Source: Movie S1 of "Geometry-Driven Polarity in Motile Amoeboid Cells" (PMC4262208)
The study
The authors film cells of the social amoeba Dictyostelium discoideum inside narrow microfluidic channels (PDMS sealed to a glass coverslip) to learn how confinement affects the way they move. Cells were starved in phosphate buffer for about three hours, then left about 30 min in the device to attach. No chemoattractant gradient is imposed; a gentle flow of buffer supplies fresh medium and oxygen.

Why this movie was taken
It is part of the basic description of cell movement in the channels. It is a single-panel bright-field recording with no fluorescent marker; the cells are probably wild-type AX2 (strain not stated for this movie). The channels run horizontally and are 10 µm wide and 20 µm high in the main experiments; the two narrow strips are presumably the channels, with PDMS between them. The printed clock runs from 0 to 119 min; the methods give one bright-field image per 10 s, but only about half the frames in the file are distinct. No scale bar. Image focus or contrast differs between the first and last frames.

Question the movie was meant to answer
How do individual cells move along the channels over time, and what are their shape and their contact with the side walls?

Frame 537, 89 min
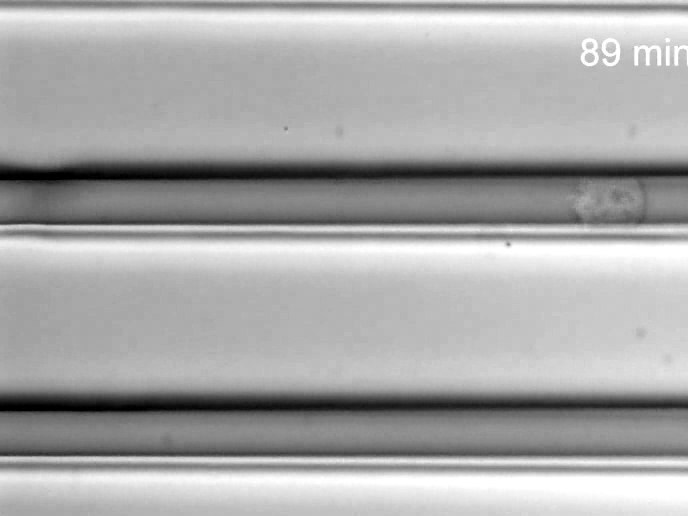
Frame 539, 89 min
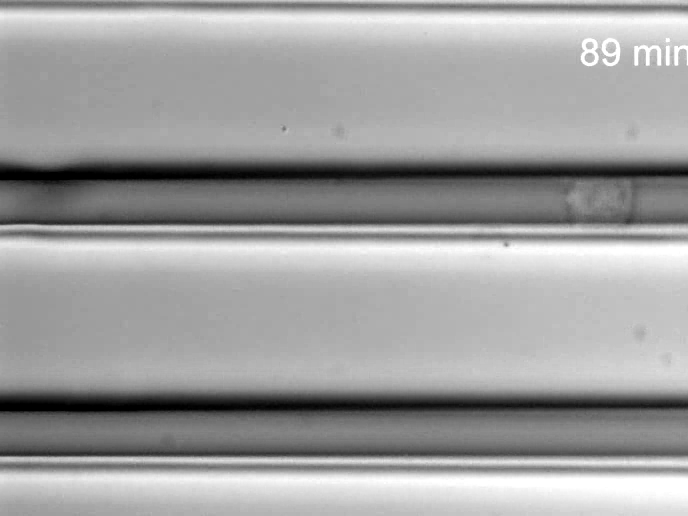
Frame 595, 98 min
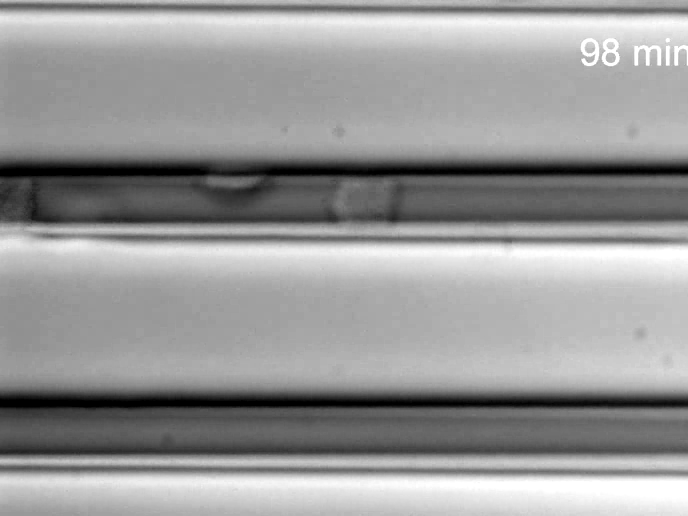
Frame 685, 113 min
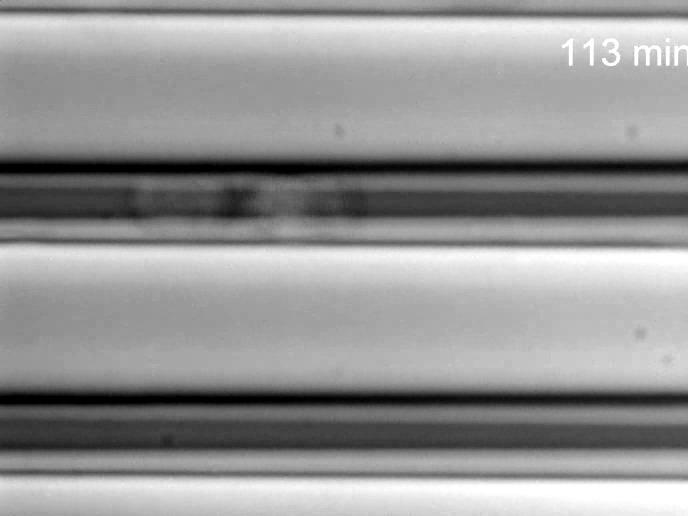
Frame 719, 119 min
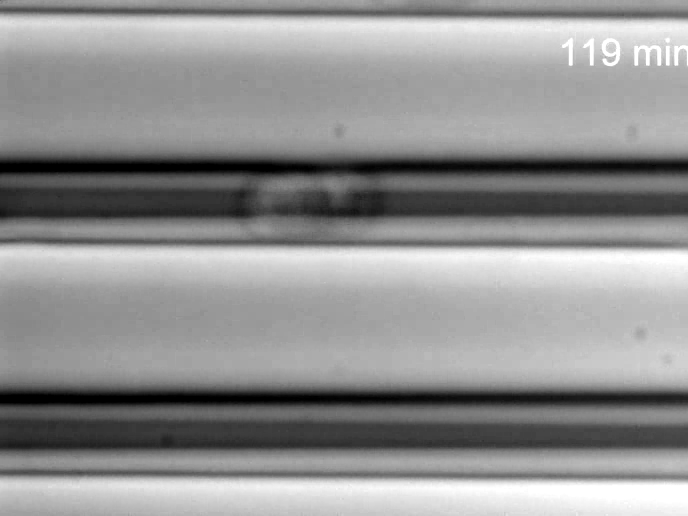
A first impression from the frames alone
Separated cells flatten, recoil and re-bridge at about the same time, a possible shared 'cringe'. Seen: at about 104-105 min the joined pair reaches its longest outline (about 28 µm) against one wall. At about the same time the third cell, still separated, loses its dark round body, pulls its front back about 5 µm and flattens onto the opposite wall (105-106 min). The third cell then bridges again by 106-107 min, and the pair is compact by 108-109 min. My notes treated these as independent events: recoil after stretching, and a change of contact mode. Established: cells starved this long relay cAMP, and a sudden cAMP rise makes them cringe and then re-extend. Inference: a self-generated cAMP pulse held in the narrow channel could time both responses. A focus change is the main rival, because wall contrast also changes late in the movie.

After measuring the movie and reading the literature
Neighbouring amoebae change shape near, not in, step
In one event late in the film, a single amoeba lets go of a wall and collapses while two collided amoebae nearby also shorten, but the shortenings are about two minutes apart and give no evidence of a shared chemical signal.

No movie here reports cAMP, calcium or force, and the event happens once, so its cause is untested. What can be tested is whether two nearby bodies change shape together.

Late in Movie S1 the upper channel holds a persistent walker that has run into a cell on the upper wall, and a third cell to their left. The third cell bridges the channel until 105.3 min. By 106.0 min it has left the upper wall; as it lets go it pushes a thin front forward, then collapses, shortest at 106.7 min, and bridges again at 107.0 min. Focus drifts in this stretch but without a step.

The pair is longest at about 104.8 min and leaves the lower wall at about 105.5 min, with only 2-3 µm of retraction. Its right tip holds until 107.0 min, when the third cell has already re-bridged, and it is compact at 108.0-108.7 min. Its brightness ramps up and stays high, whereas the third cell gives a short pulse. The wall releases are thus within 20-40 s, but the shortest states are about 2 min apart.

Zero-lag activity is uncorrelated (r about 0). This test has limits: a planted shared pulse at half the third cell's size would show, at a quarter it would not. One measurement goes against me: with the pair lagging by 100 s, r is 0.59. That is the best of 19 lags, and random series with the same autocorrelation do as well in 18% of runs.

Comparisons: in 0 of 4 windows of Movie S3 were two separated cells active together above chance. Earlier in Movie S1 an upper-wall cell passed by a walker recoiled about 9 µm in 20 s while 0 of 2 neighbours collapsed. I withdraw a claim that a solitary walker in Movie S3 shortened abruptly: floating specks had misled the edge finder. No base rate for solitary collapse was obtained.

A cAMP pulse is possible at this age and flow does not exclude it, but a signal crossing 10-17 µm should arrive within a second (inference), and the detaching cell first extends. The paper describes random walkers of strongly varying shape, collisions and front oscillations of about 1.2 min, so a near coincidence is unremarkable. For this one event, the claimed common timing of recoil and re-extension does not hold; a weak or delayed coupling is not excluded.

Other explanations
1. Shared cAMP pulse or cringe (about 7%). For: the cells are about 3.5-5.3 h into starvation, the relay period; PMC3547869 finds synchronous oscillations after 3-5 h and cites recovery in 2-3 min; the 100 s lag could be a relay delay. Against: cAMP should cross the 10-17 µm gap in under a second (inference); the third cell extends as it detaches; no pulse in the pair; one event; no reporter. Buffer flow does not exclude it: waves survive flow in PMC5874059.
2. Focus artefact (about 3% for the whole). Drift is real and blurs outlines, but has no step at the event.
3. Pressure or flow coupling along the channel (about 6%). For: wall releases within 20-40 s. Against: the paper says persistent walkers do not occlude the section. Untested: no tracer was followed across the event.
4. Unseen thin contact (about 4%). The third cell's thin front reached about 175 px, the pair's edge was about 225 px: visible gap about 10 µm, in a defocused stretch.

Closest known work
Nearest opened: PMC3547869: starved Dictyostelium populations show synchronous periodic cell-substrate and cell-cell contacts with cAMP signalling. Same: starved cells, changing contacts. Differs: flat surface, many cells, periodic for hours; here one event, not shown to be in step. Nothing is left as new.
PMC5874059 (opened): cAMP waves at 3-6 h under flow in a 2 mm wide channel, period about 6 min; far wider and denser.
PMC4262208 (opened): random walkers and collisions, the ordinary setting of both episodes.
PMC7213982 (not opened; abstract opening): contact following, which needs contact not seen here.

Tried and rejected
Withdrawn from my first report: 'two spontaneous shortenings' of a solitary walker in Movie S3. The montage shows no such collapse; floating specks beside the cell had inflated the automatic length. So I have 0 confirmed solo collapses there, and no measured base rate for a solitary cell; this weakens the chance explanation.
Threshold edges were unreliable on defocused bodies and were checked by eye. The wall strip measure fails for the pair's lower wall. Brightness after frame 669 is not comparable. A first Movie S3 analysis used the wrong rows and was redone. The neighbouring top channel shows only its lower wall and gives no control.

